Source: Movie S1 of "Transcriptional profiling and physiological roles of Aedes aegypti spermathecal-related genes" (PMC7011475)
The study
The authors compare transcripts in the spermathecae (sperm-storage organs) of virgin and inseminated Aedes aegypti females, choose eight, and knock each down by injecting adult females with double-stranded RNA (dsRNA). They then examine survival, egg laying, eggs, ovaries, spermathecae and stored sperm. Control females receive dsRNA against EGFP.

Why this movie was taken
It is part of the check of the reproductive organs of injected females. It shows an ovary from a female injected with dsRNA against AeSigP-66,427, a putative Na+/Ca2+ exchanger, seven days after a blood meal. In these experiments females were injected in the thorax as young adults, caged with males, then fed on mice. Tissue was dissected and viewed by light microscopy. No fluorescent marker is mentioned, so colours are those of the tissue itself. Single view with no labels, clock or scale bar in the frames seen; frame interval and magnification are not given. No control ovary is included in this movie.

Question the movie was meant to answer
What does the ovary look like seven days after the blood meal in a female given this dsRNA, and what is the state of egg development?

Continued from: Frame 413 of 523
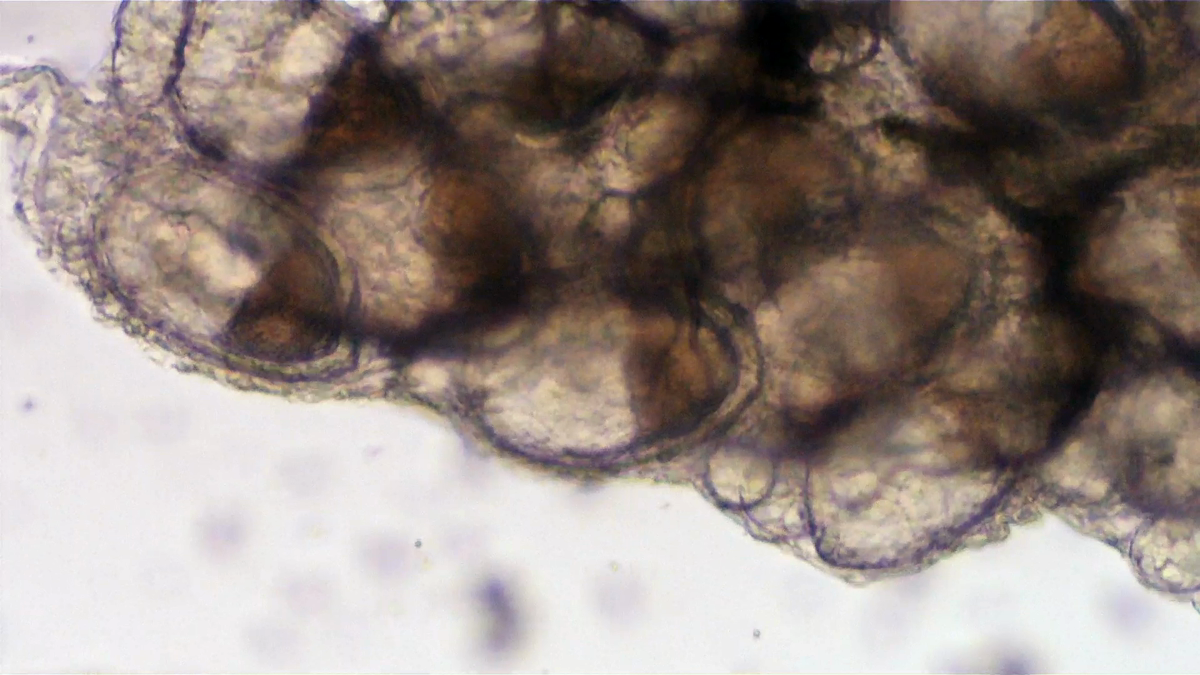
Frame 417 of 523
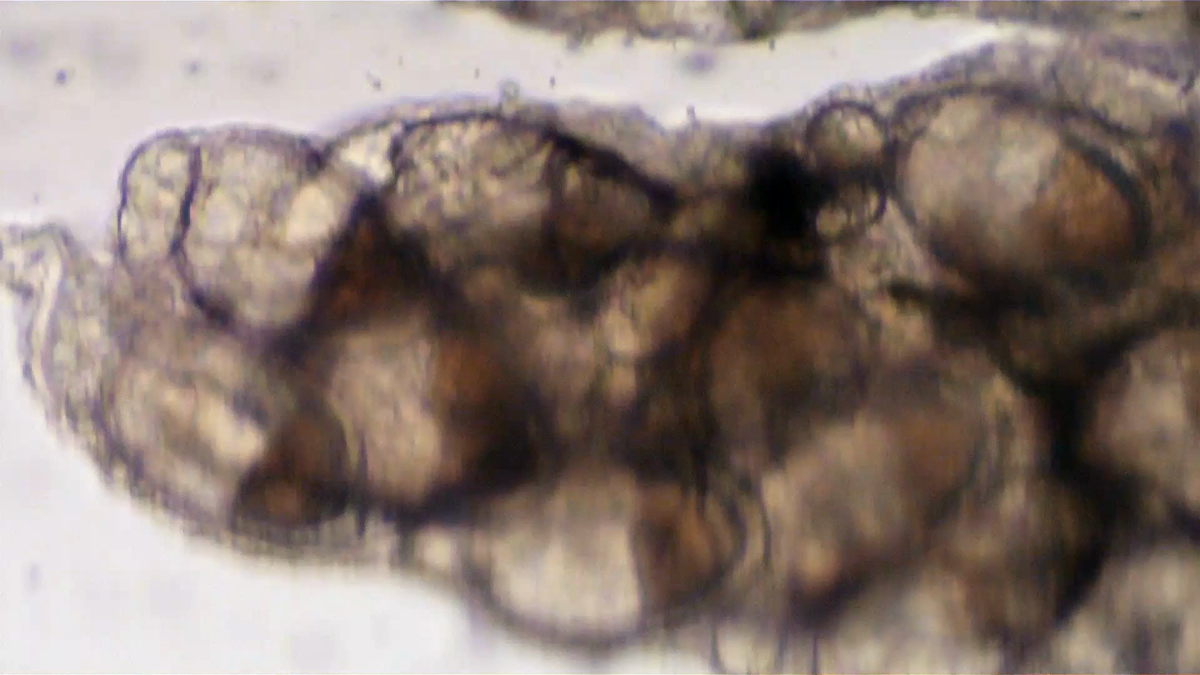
The ovary's closed end now comes into view across its full width, and one ovariole there can nearly be followed in order. At the tip corner, a small translucent body without obvious yolk, probably the secondary follicle, is separated by a dark boundary from a larger compartment packed with rounded nurse-cell outlines, and a dark, yolky oocyte lies at the far end. That sequence matches the normal insect arrangement and supports preserved polarity and follicle succession more directly than before, although overlap could still mislead. Two small clear follicles also sit at the nurse-cell end of a large rounded follicle farther along this margin.

The oocytes here are again compact, with large translucent compartments persisting, so the halt in yolk filling reaches both sides of the tip, and no elongated mature egg appears. The tissue beyond the clear gap may be the other ovary or another fold of this one. The rapid shift carries all the follicles together, so it is specimen movement, not contraction.

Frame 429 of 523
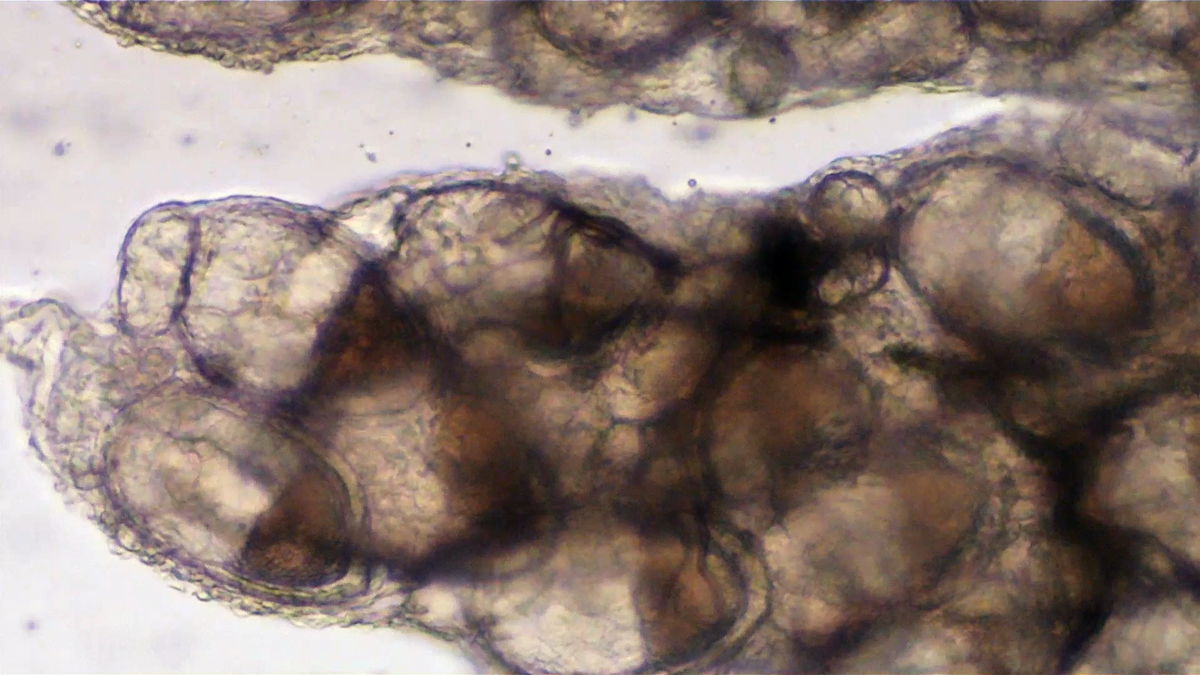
The ovary is at rest, and its follicles still look halted partway through yolk filling. After a brief shift of the whole specimen, they hold their spacing with no visible sheath contraction.

Sharper focus shows that the lower tip follicle is still enclosed by smooth, continuous layers, with its compact yolky oocyte capping one end. That again argues against advanced resorption, although the bright patch beside the oocyte persists and early nurse-cell breakdown remains possible. The upper small clear follicle on the margin now shows several cell outlines inside and no obvious yolk, as expected of a resting secondary follicle.

A dark strand over a neighbouring follicle resolves into several fine, diverging lines, probably tracheal branches. If so, air supply lines reach these follicles, though whether they deliver enough oxygen cannot be judged. The tissue across the gap also contains rounded follicles, so it is ovarian, either the paired ovary or a fold of this one.

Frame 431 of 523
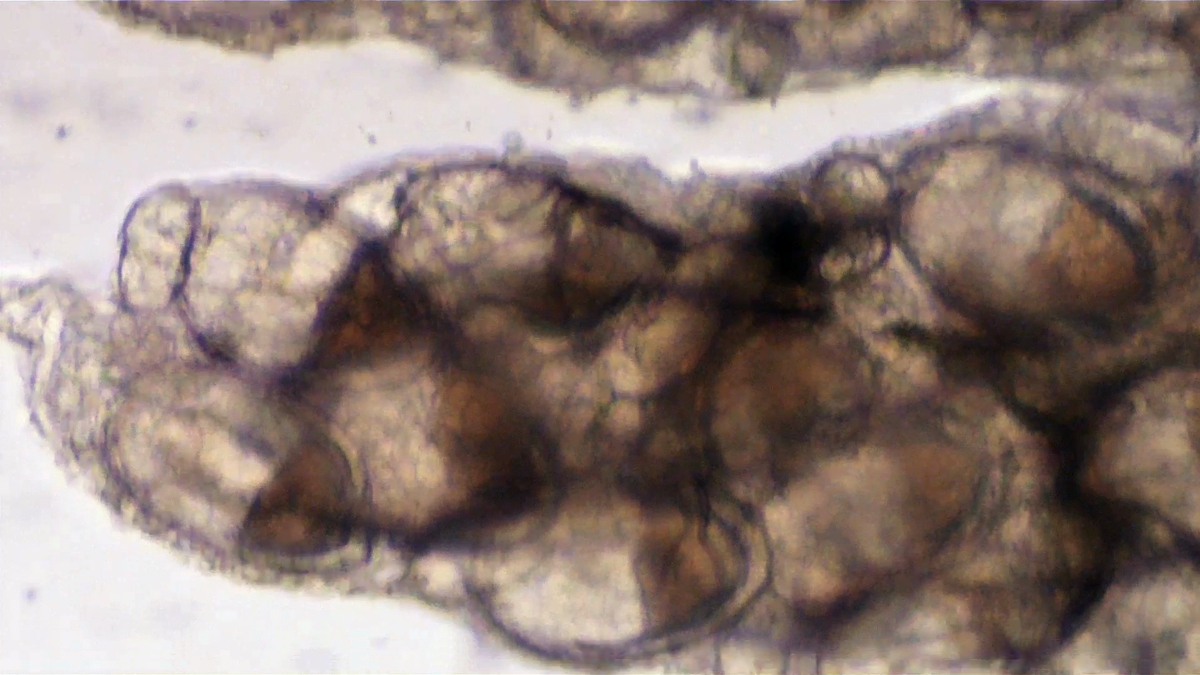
The ovary shows no biological change over these two frames, and its follicles remain halted with compact, yolky oocytes beside large translucent nurse-cell compartments. The tissue seems to draw together slightly across its width, because the lower tip follicle moves farther than the ovarioles on the opposite margin. Free debris shows the same gradient, however, as if the specimen moved while the camera was reading out each image, so this is not evidence of sheath contraction.

The movement brings more of one lower follicle into view. Its outer edge is smooth and rounded, and a continuous layer curves around its oocyte end, so this follicle also looks intact rather than collapsed, as advanced resorption would make it. Yolk fills less than half of it, matching its neighbours. Fine detail at the tip is blurred, so early nurse-cell breakdown there cannot be judged, and fading of the tip follicle's surrounding layers should not be read as their loss.

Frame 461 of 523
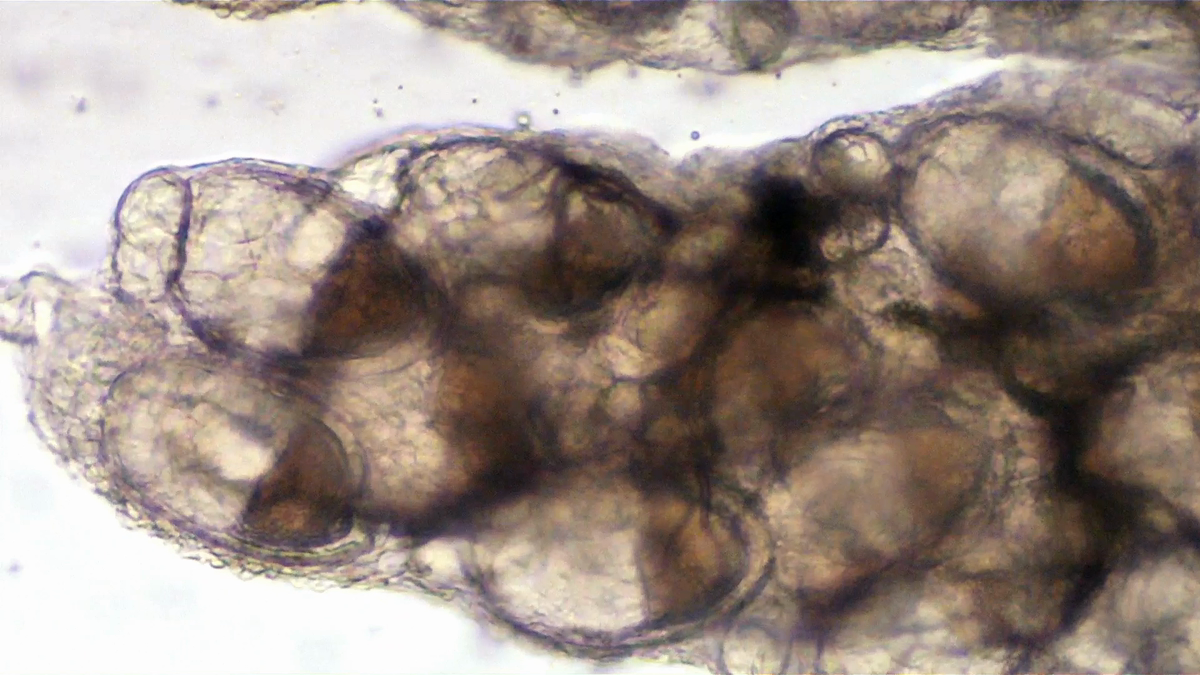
The ovary's closed end sways slightly after the specimen is shifted, and its follicles show no further yolk filling. Over about 20 frames the tip follicles drift together, outward along the organ and sideways, by roughly 3–4% of a follicle's length, then hold and begin to ease back, while the deeper follicles stay nearly still. Because the sway directly follows the shift, elastic settling is the likeliest cause; a slow relaxation of sheath muscle cannot be excluded.

The upper tip follicle is now easier to stage. Its oocyte, which had looked like a narrow wedge, emerges as a broad, rounded yolk cap filling about a third of the follicle. It appears as the tip sways and focus sharpens while the follicle's outline barely changes, so this is a slight roll, or a deeper part coming into focus, rather than yolk uptake. The compartment beside it keeps its cell outlines, probably nurse cells overlaid by follicular epithelium.

The lower tip follicle's layers reappear, confirming that blur had hidden them and again arguing against advanced resorption. The outermost covering is finely scalloped, perhaps because the sheath is slack around follicles that never enlarged. The lower tip follicle's bright patch persists, so local nurse-cell breakdown remains unresolved.

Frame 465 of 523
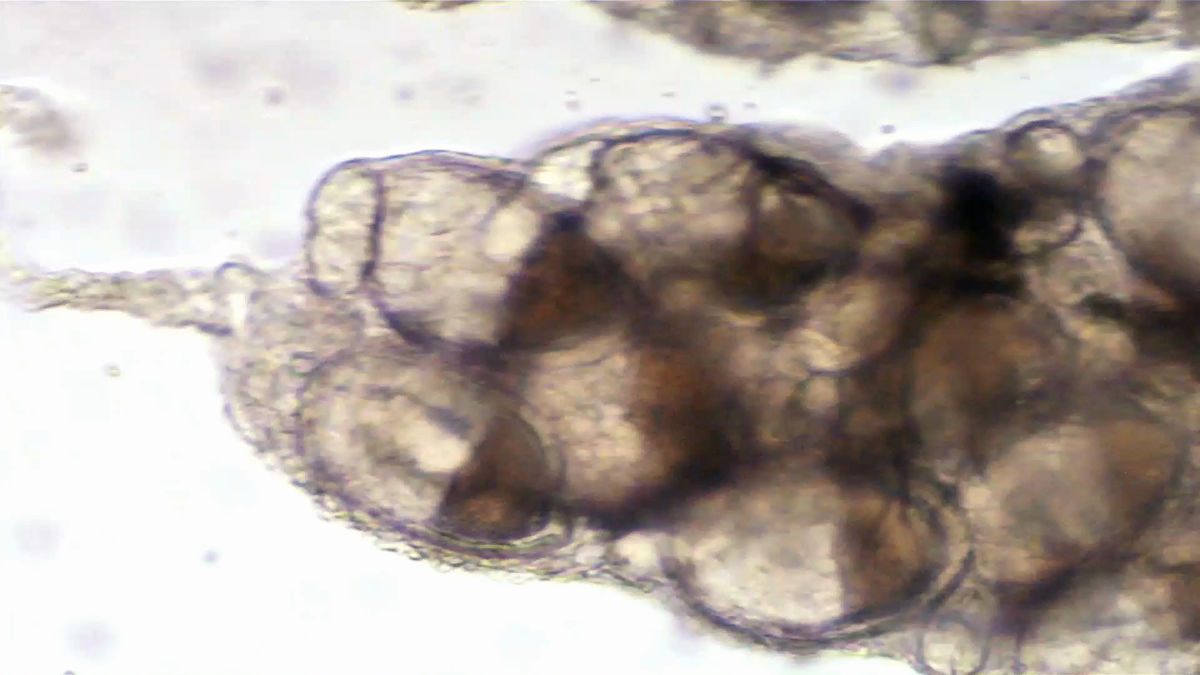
The ovary's closed end continues into a slender strand, probably the suspensory filament of the ovarian sheath. In other work on mosquitoes, such a filament tethers the front of each ovary inside the abdomen, while the oviduct leaves from the opposite end. The strand joins the outer covering at the tip, and the nurse-cell ends of nearby follicles face it, with the yolky oocytes on the far side. That independently supports this as the anterior end and the follicles' polarity as normal. A torn piece of sheath is still possible. It is pale and granular, unlike the dark, air-filled tracheae.

The strand has the same finely bumpy edge as the covering, so the scalloping may be ordinary sheath texture, which weakens the earlier guess of slackness around undersized follicles.

The follicles and debris shift rapidly together as the specimen moves, with no contraction evident. Once sharpness returns, the compact yolk caps and nurse-cell compartments are unchanged, and no mature egg appears.

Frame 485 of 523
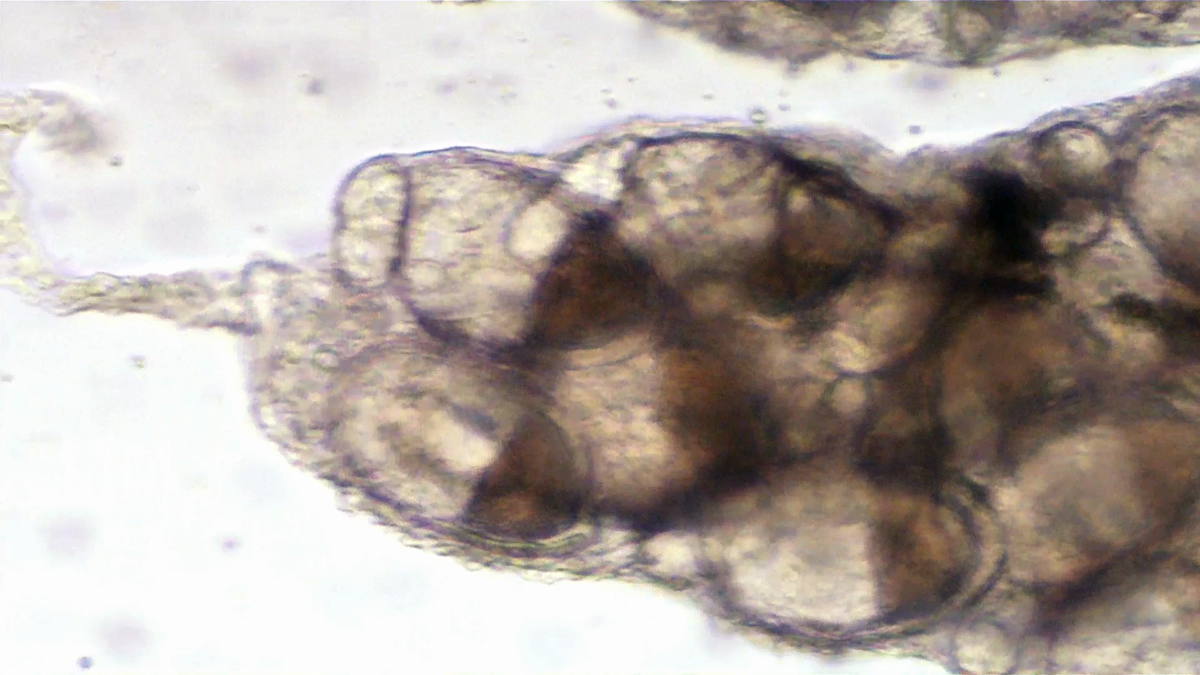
The cord at the ovary's front end now reads as one long, flexible strand: it bends sharply and appears to loop back to the pale clump that had looked like separate debris, although part of the loop lies out of view. That favours a suspensory filament cut from its attachment during dissection over a short shred of sheath, but a long strip of torn sheath could look the same. Its slack curve suggests it no longer holds the ovary under tension.

The follicles remain halted. Each yolk cap keeps its sharp, straight or gently curved border, and the middle follicle's translucent compartment still shows fine pebbling, probably intact follicular epithelium. The rounded clear body against the upper tip oocyte stays fixed, so it may be a nurse cell or a fluid-filled space; nothing shows it breaking down.

The tip follicles tilt slightly sideways against the deeper ones, back the way they came after the earlier shift, before everything moves together at the end. This suits a loose end settling and gives no clear evidence of sheath contraction.

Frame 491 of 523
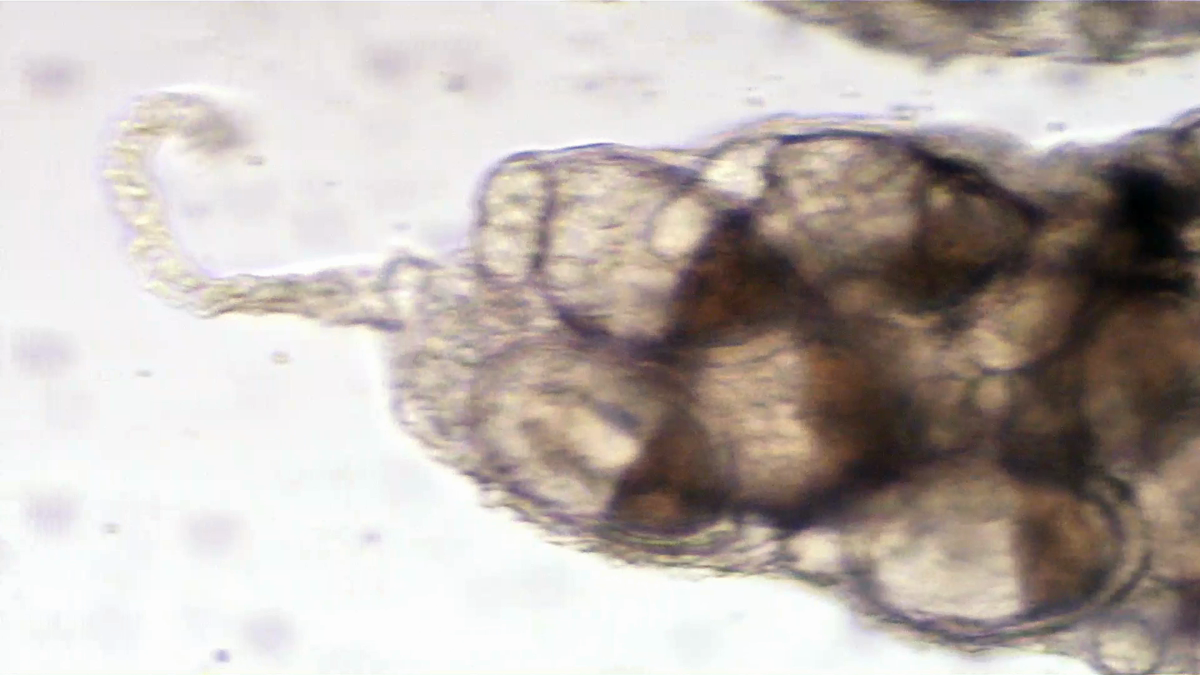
The ovary's front cord is now visible along its whole exposed length, as one unbroken strand of fairly even width that leaves the tip and curls into a hook. The pale clump is its free end, blurred probably because it lies at another depth, so the suspected loop is confirmed. This strengthens the case for a suspensory filament cut during dissection, though a rolled strip of sheath is still possible. Its beaded outline probably comes from small cells bulging along it, as on the ovary's covering.

The hook keeps its curve while ovary, strand and free debris shift together by nearly the same amount, so neither strand nor sheath visibly contracts. The small follicle at the upper tip again shows several rounded cell outlines and no obvious yolk, consistent with a resting secondary follicle. Beside it, the larger follicles keep their compact yolk caps and nurse-cell compartments: egg development remains halted, with no mature egg here.

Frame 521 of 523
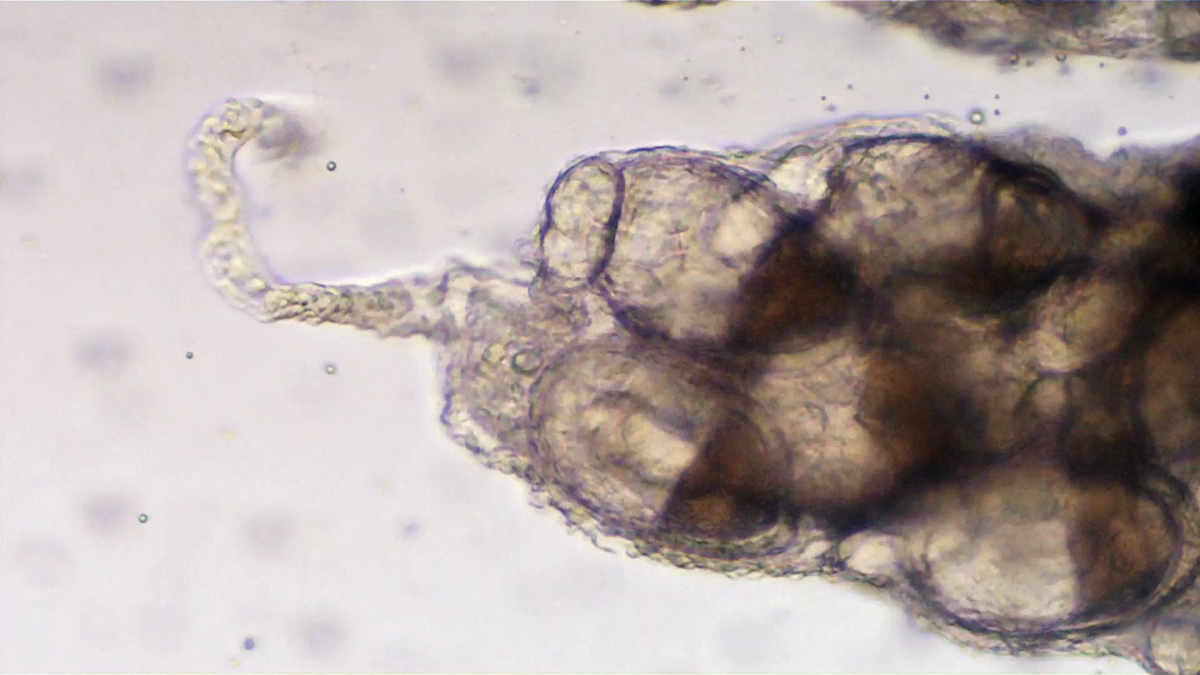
The ovary ends the sequence with its follicles still only partway through yolk filling. After the specimen shifts and settles, the tip and the base of the cord sink a little to one side and the cord's hook draws slightly closer to the ovary, as a loose end would when movement stops; the follicles keep their order, and no sheath contraction is evident.

Sharper focus shows the follicles' organisation better. Smooth, curved layers now follow the lower tip follicle around its yolky end, again arguing against collapse or advanced resorption. Its bright patch lies beneath a distinct curved outline, so it could be part of a nurse cell or a space beside one, though local breakdown is not excluded. At the upper tip, a sharp boundary separates the small, yolk-free follicle from the larger one behind it, supporting successive follicles in one ovariole.

Seven days after blood, when eggs would normally be mature or laid, no mature egg is visible here. Yolk uptake probably began and stalled, although a later batch starting after egg-laying would look similar. Without a control the cause, including any loss of the exchanger, remains unproven.

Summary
An *Aedes aegypti* ovary is a bundle of ovarioles. After blood, each primary follicle's oocyte takes up yolk proteins made by the fat body, while nurse cells supply RNA and cytoplasm; normally the nurse cells then degenerate and an elongated, chorion-covered egg forms. In this ovary, follicles had begun that process without visibly finishing it. At the torn end (frame 1), rounded follicles pair a granular, yolky oocyte with a translucent nurse-cell compartment. That end rocks twice by about two degrees (frames 1–118), almost in step with droplets in the fluid, so muscle or flow could be responsible. As the view moves along and across the organ (frames 171–341), similar follicles recur, with varying yolk content and many out of focus, and neighbouring ovarian tissue, probably the paired ovary, also shows rounded follicles (frames 232–258). At the closed end (frames 407–521), compact yolk caps fill about a third of the clearest follicles, oocytes lie away from the tip, and small, apparently yolk-free follicles sit beside nurse-cell ends. No follicle visibly advanced: the movie surveys one dissected specimen, so changes between views are mostly changes of place or focus.

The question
Partly answered. Seven days after blood, this ovary contains rounded, incompletely yolked follicles with persistent nurse-cell compartments, and no elongated mature egg is visible. In the related *A. triseriatus*, oocytes pass half of the follicle within about 12–18 hours of blood (PMC10926484), so these are at an early stage. Frames 1, 413, 461 and 521 show this best; frame 229 is too blurred for staging. Most follicles look intact, so widespread advanced resorption is unlikely, but early resorption would need staining to see. Egg development probably stalled during yolk deposition. One late time point cannot exclude very slow development, or a first batch already laid with the next generation starting yolk uptake, as happens in *A. triseriatus* (PMC10926484). The movie cannot show that dsRNA against the putative Na+/Ca2+ exchanger caused this: it has no control ovary, knockdown measurement or blood-meal check, and covers one specimen.

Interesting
1. Part-yolked follicles remain intact, with smooth surrounding layers and cell outlines (frames 413–521). Growth may have stopped without triggering resorption. I am fairly sure of the intact shape, but not of cell health; the lower tip follicle's bright patch is unresolved. Cell-death and nuclear stains across several days, with EGFP-dsRNA controls, would test this.

2. Small, apparently yolk-free follicles accompany the larger ones (clearest in frames 310, 461 and 521). They are probably secondary follicles, which might mean part of the hormonal response to blood occurred; confidence in that inference is low, since *A. aegypti* ovarioles can hold one or two follicles at different times (PMC9872435). Count eggs laid and look for follicle relics and stretched tracheoles to tell a stalled first batch from a second one, then measure ecdysteroids, circulating vitellogenin and labelled yolk-protein uptake.

3. The torn end rocked as one piece, with follicle dimensions changing by only about 1%, while the deeper ovary stayed still (frames 1–118). The closed end also swayed slightly after the specimen was moved (frames 433–461), probably settling elastically. Confidence that either shows living sheath muscle is low. Record anchored control and knockdown ovaries in still saline, varying calcium and imaging muscle calcium.

